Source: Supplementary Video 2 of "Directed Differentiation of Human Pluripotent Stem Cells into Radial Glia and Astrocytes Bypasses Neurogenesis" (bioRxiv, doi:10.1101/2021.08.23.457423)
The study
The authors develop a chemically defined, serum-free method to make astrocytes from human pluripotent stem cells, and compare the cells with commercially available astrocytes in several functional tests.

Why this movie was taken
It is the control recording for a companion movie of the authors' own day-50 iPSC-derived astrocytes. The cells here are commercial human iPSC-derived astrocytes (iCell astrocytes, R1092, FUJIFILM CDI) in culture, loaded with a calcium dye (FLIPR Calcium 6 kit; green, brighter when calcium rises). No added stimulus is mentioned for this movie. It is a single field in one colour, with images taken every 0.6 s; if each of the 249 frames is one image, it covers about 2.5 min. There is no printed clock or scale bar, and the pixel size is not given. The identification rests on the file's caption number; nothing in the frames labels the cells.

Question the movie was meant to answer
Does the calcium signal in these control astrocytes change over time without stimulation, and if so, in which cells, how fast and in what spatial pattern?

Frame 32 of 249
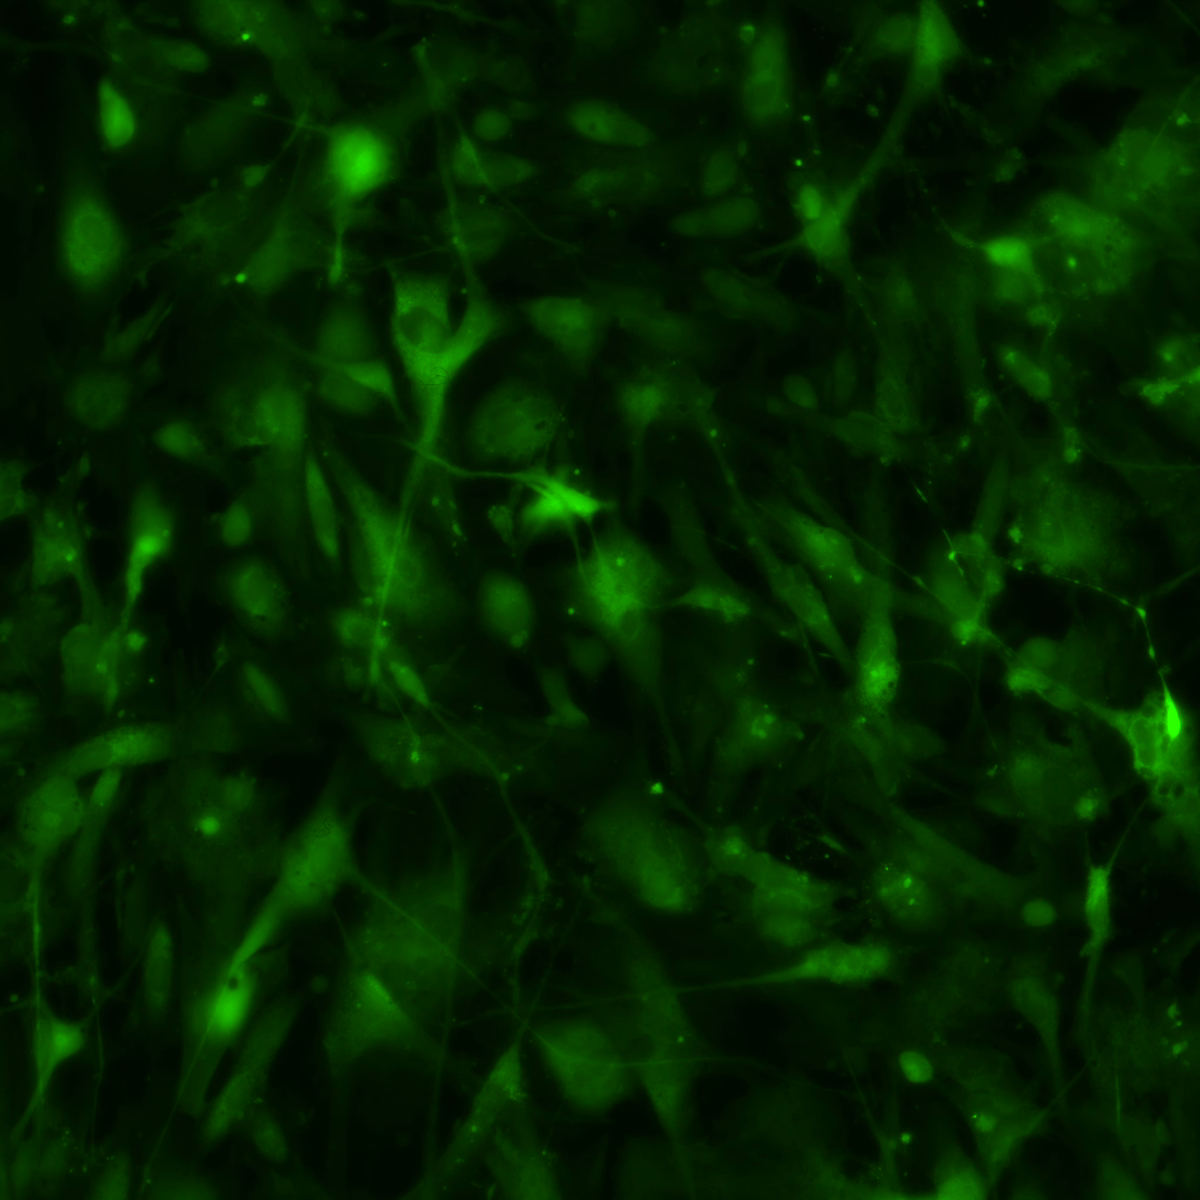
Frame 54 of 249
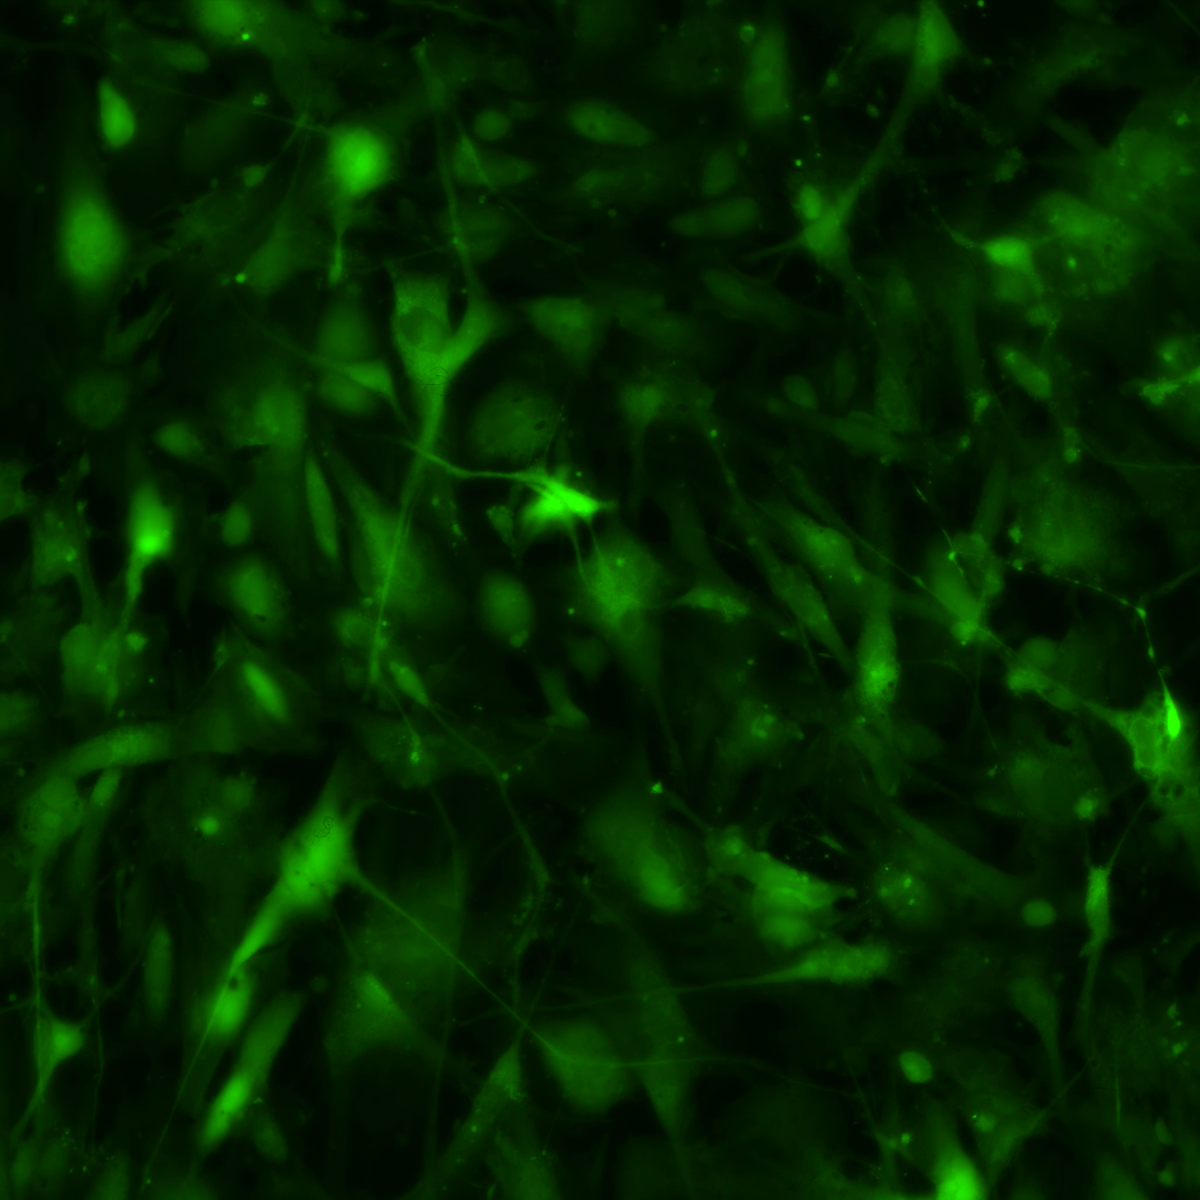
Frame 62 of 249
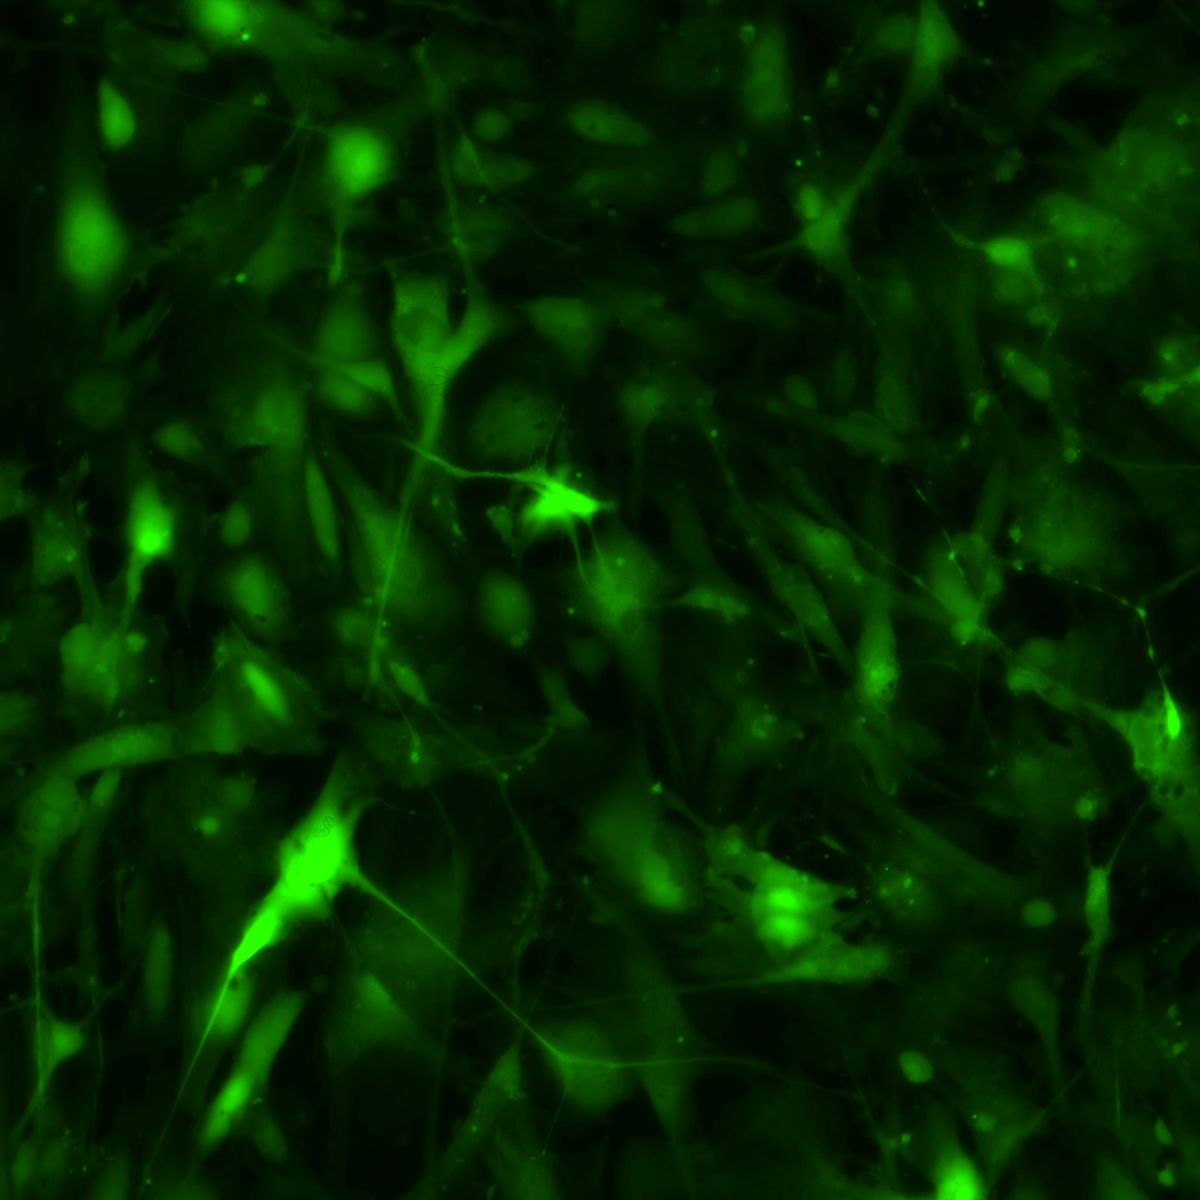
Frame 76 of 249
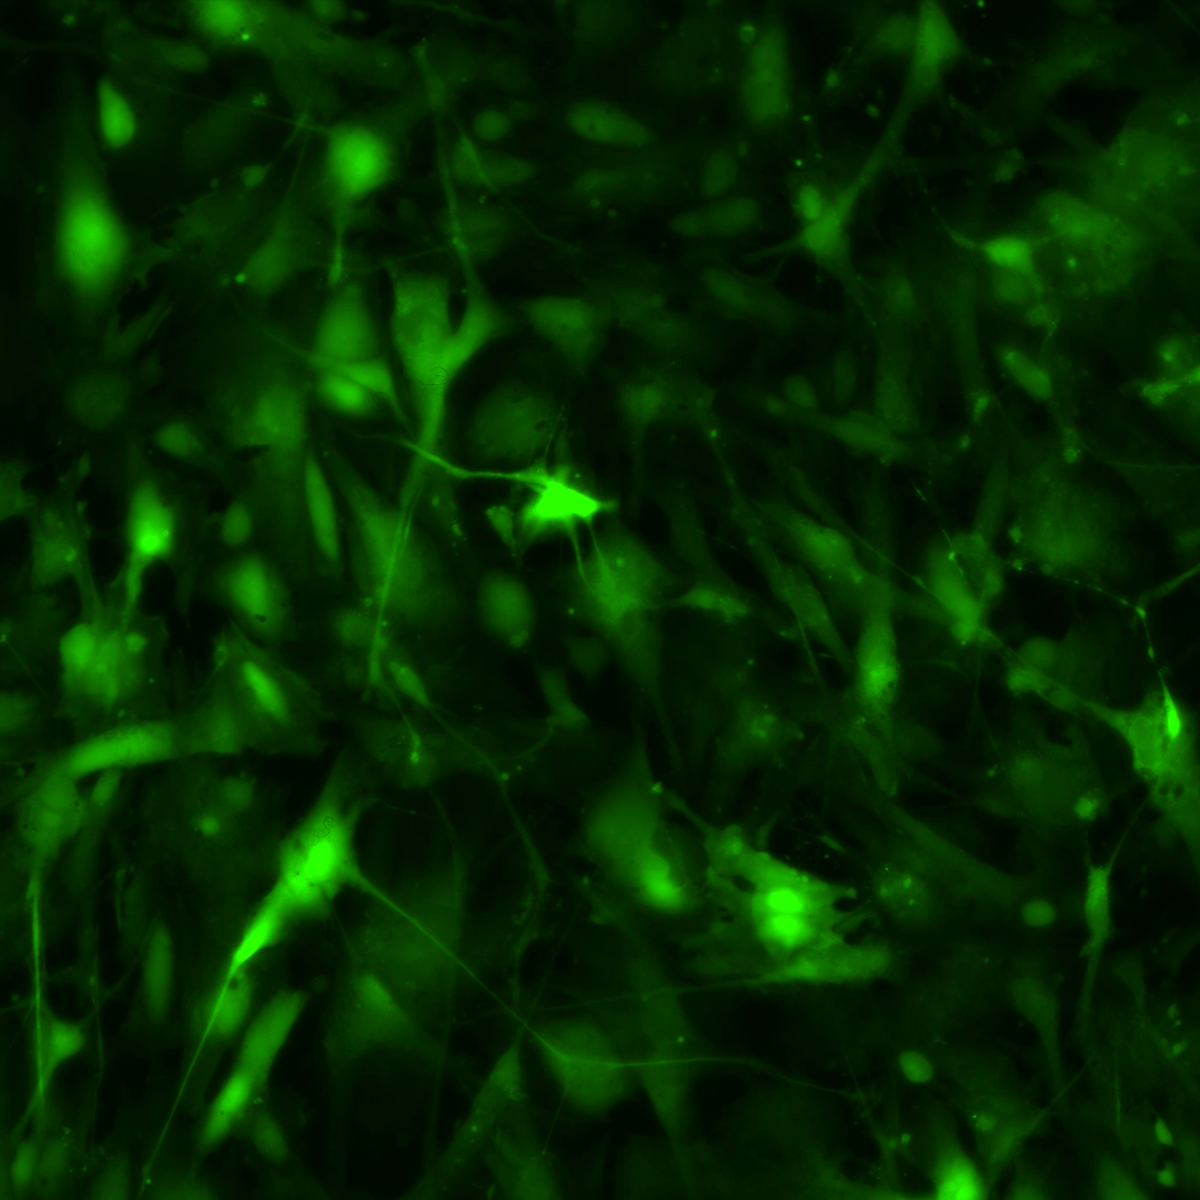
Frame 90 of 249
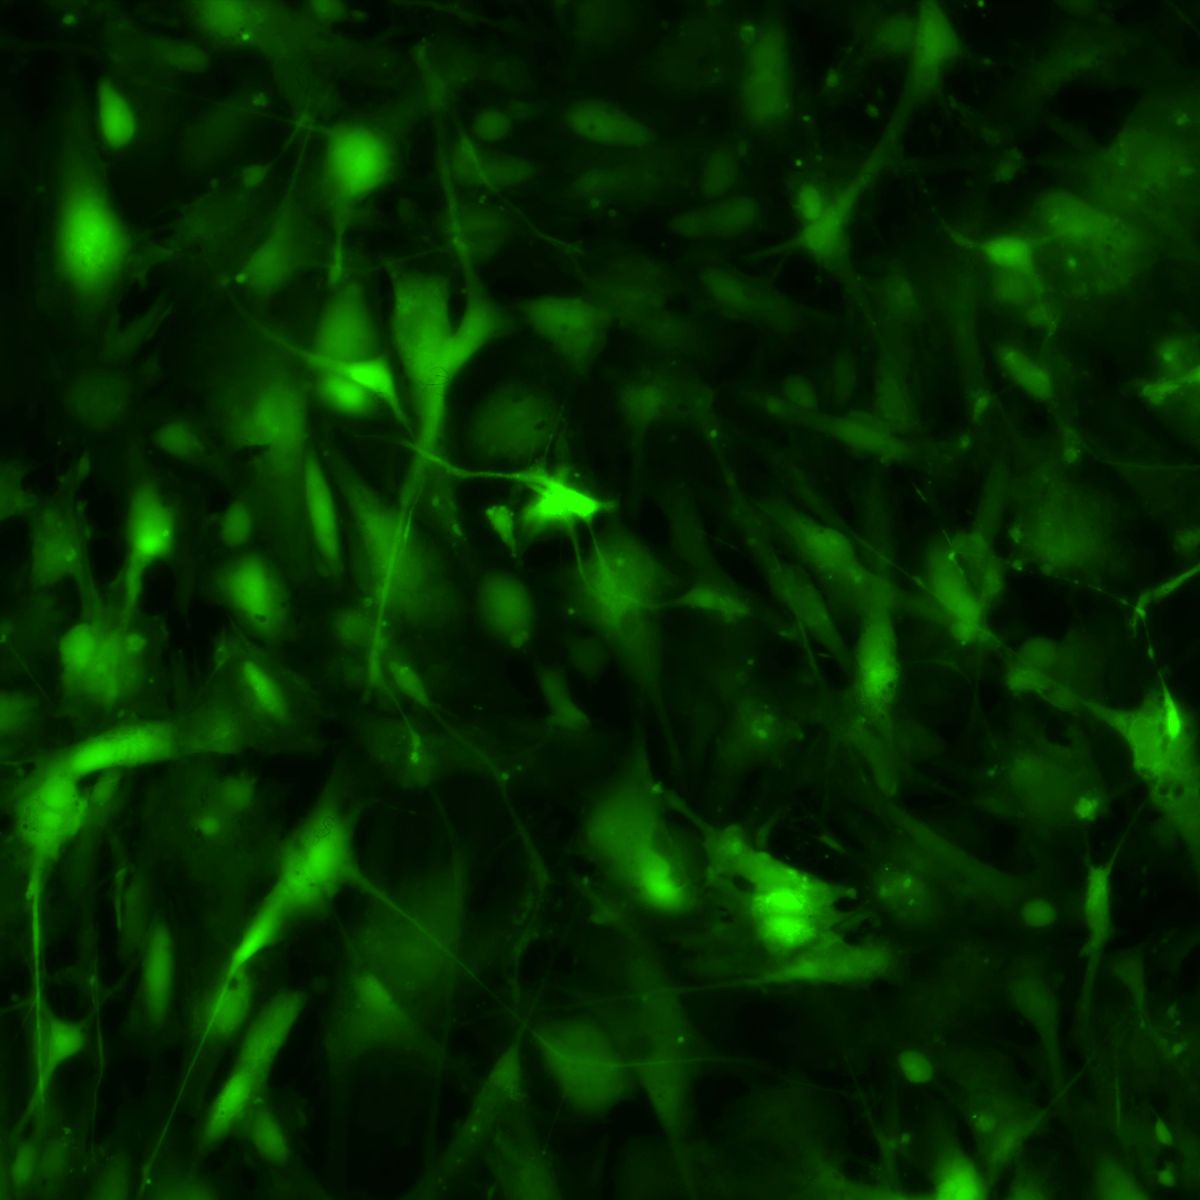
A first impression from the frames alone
Most responding astrocytes show one long calcium rise inside a shared window, with no clear repeat. Seen: about 19 s of near quiet, then many staggered rises concentrated around frames 43-153, then mostly recovery. The large branched, compact spiky, curved, triangular, spread and spindle cells each rise and fall once, and none clearly fires again. Inference: independent ongoing activity should have been under way at the start and produced some repeats, so this may be one population episode. It could be triggered by the onset of blue light, a medium or temperature disturbance, or a slowly spreading transmitter. The alternative is that each cell's cycle is longer than the 2.5 min recording. This matters because the movie serves as a no-stimulus control.

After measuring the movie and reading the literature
Unstimulated astrocytes mostly rise once, after a delay
In one recording of human astrocytes with no stated stimulus, 2 of 232 measured spots began a calcium rise in the first 18 seconds (0 of 150 in the companion movie), 200 of 232 (122 of 150) then rose exactly once and one (none) rose twice, so these short movies may show one shared episode rather than steady background activity; what starts it was not tested.

The cause of the episode could not be tested: no long, dark-pause, low-light or settled recording is available. What follows is about timing, in two movies.

In the control movie I followed 232 bright or variable spots. At a 12% threshold 200 rose once, 31 never and one twice. Only 2 of 232 began in frames 1-30 (18 s) and 10 by frame 45. The chance that a still-silent spot starts to rise then climbs to about 0.3 per 10 s near frames 120-165 and falls away. The companion movie of the authors' own astrocytes repeats this: 0 of 150 by frame 45, 122 rising once, none twice.

How blind is the measurement? Rises pasted into the start were found in 99 of 148 cases at full size but 58 at half size in the control movie, and 110 and 79 of 119 in the companion. So the quiet start is real for large rises only. Late repeats were found in 63 of 72 at full size, 29 at half and 1 at 0.3. About 85 repeats were expected if recovered spots were as excitable as silent ones; one was seen. A refractory period would do that as well as a single trigger. In the companion movie repeats are barely tested.

Evidence against a clean single episode: at 5% and 3% thresholds 4 and 21 of 232 spots rise twice, and 9 of 100 image blocks do, mostly from different cells as far as the spots show. Also, 11 and 15 spots dim strongly at the start and later rise, as if finishing an earlier event.

Neighbouring spots rise at similar times, without one front crossing the field.

The file misleads in three places: everything jumps about 7% at frame 153/154, which is not calcium; the first eight frames are nearly identical; and the start is a common dimming of about 9%, not a flat line.

The paper reports slow spontaneous spreading transients, alike in both cell types, but in what I read gives no single-cell timing and no light dose for the movies. Fig. 4l rises before drug addition, which fits a start-of-recording response but also temperature or dye drift.

I put a start-of-recording trigger at about 40%, a slow natural cycle at 35%. The nearest opened paper reports repeated spontaneous waves in human iPSC astrocytes under deliberately low light. What is left as new is the counted lag and near-absence of large repeats. A 20-30 min recording with a dark pause would decide.

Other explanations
1) Spontaneous episodes with a culture-wide cycle or refractory time longer than the recording (about 35%). For: half-widths near 40 s, local clustering, early dimmers that could be tails of a previous episode, and the authors call it spontaneous. Against: both files must begin in the quiet phase, unless clips were chosen.
2) Trimming of files to start before a visible episode, as the main reason for the quiet start (about 17%; can combine with 1). For: two selected movies of unequal length (249 and 201 frames). Against: early fast-then-slow dimming, though a previous rise could give it.
3) Independent cells with one random slow event each (about 5%). Against: 2 of 232 and 0 of 150 onsets in frames 1-30, neighbour clustering; for: limited early sensitivity in the main movie (99/148).
4) Artefact for the whole episode (under 3%): rises are staggered by spot, gain steps are simultaneous. The frame 153/154 jump is an artefact.

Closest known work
Nearest opened: PMC8834281 (passages). Same: unstimulated human iPSC astrocytes, 5 min Fluo-4 movies, spontaneous waves in most cells often passing to neighbours. Differs: inter-spike intervals are reported, so cells repeat; light kept low explicitly to avoid phototoxicity. Left as new: near-absence of onsets at the start and of large repeats, in two preparations, with counts.
PMC9364045 (opened, passages): an astrocyte line oscillates spontaneously at 0.033 Hz and gives a distinct transient when a neighbour is killed by laser. Differs: repeated events, no delayed single episode.
PMC13064076 (opened, passages): hiPSC astrocytes with mostly low-threshold endogenous events; different sensor.
PMC11567556 (opened for its references): lists Knight 2003 (confocal imaging induces calcium transients) and Lavi 2003 (visible light raises calcium in cardiac cells); those two seen by title only, so the light precedent is a lead.
PMC6946540 (opened, passages): blue light plus medium changes gene expression in cultured neurons.
PMC6610155, PMC9872017 (opened, passages): slow spontaneous astrocyte activity; start-of-recording lag not addressed in the passages read.

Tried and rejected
Drift: negligible. Frame 153/154 jump as calcium: rejected, proportional everywhere. Depletion of silent spots as the whole cause of the window: does not explain the near-empty first 30 frames. Single travelling front: rejected (planar R2 0.16 and 0.10). 'None fires again' as an absolute: rejected; 1 of 232 spots at 12%, 4 at 5%, 21 at 3%, and 9 of 100 blocks show two rises. 'Quiet' as flat: rejected, common dimming. First late control was badly scaled (19/36) and was redone at three sizes; early control added.

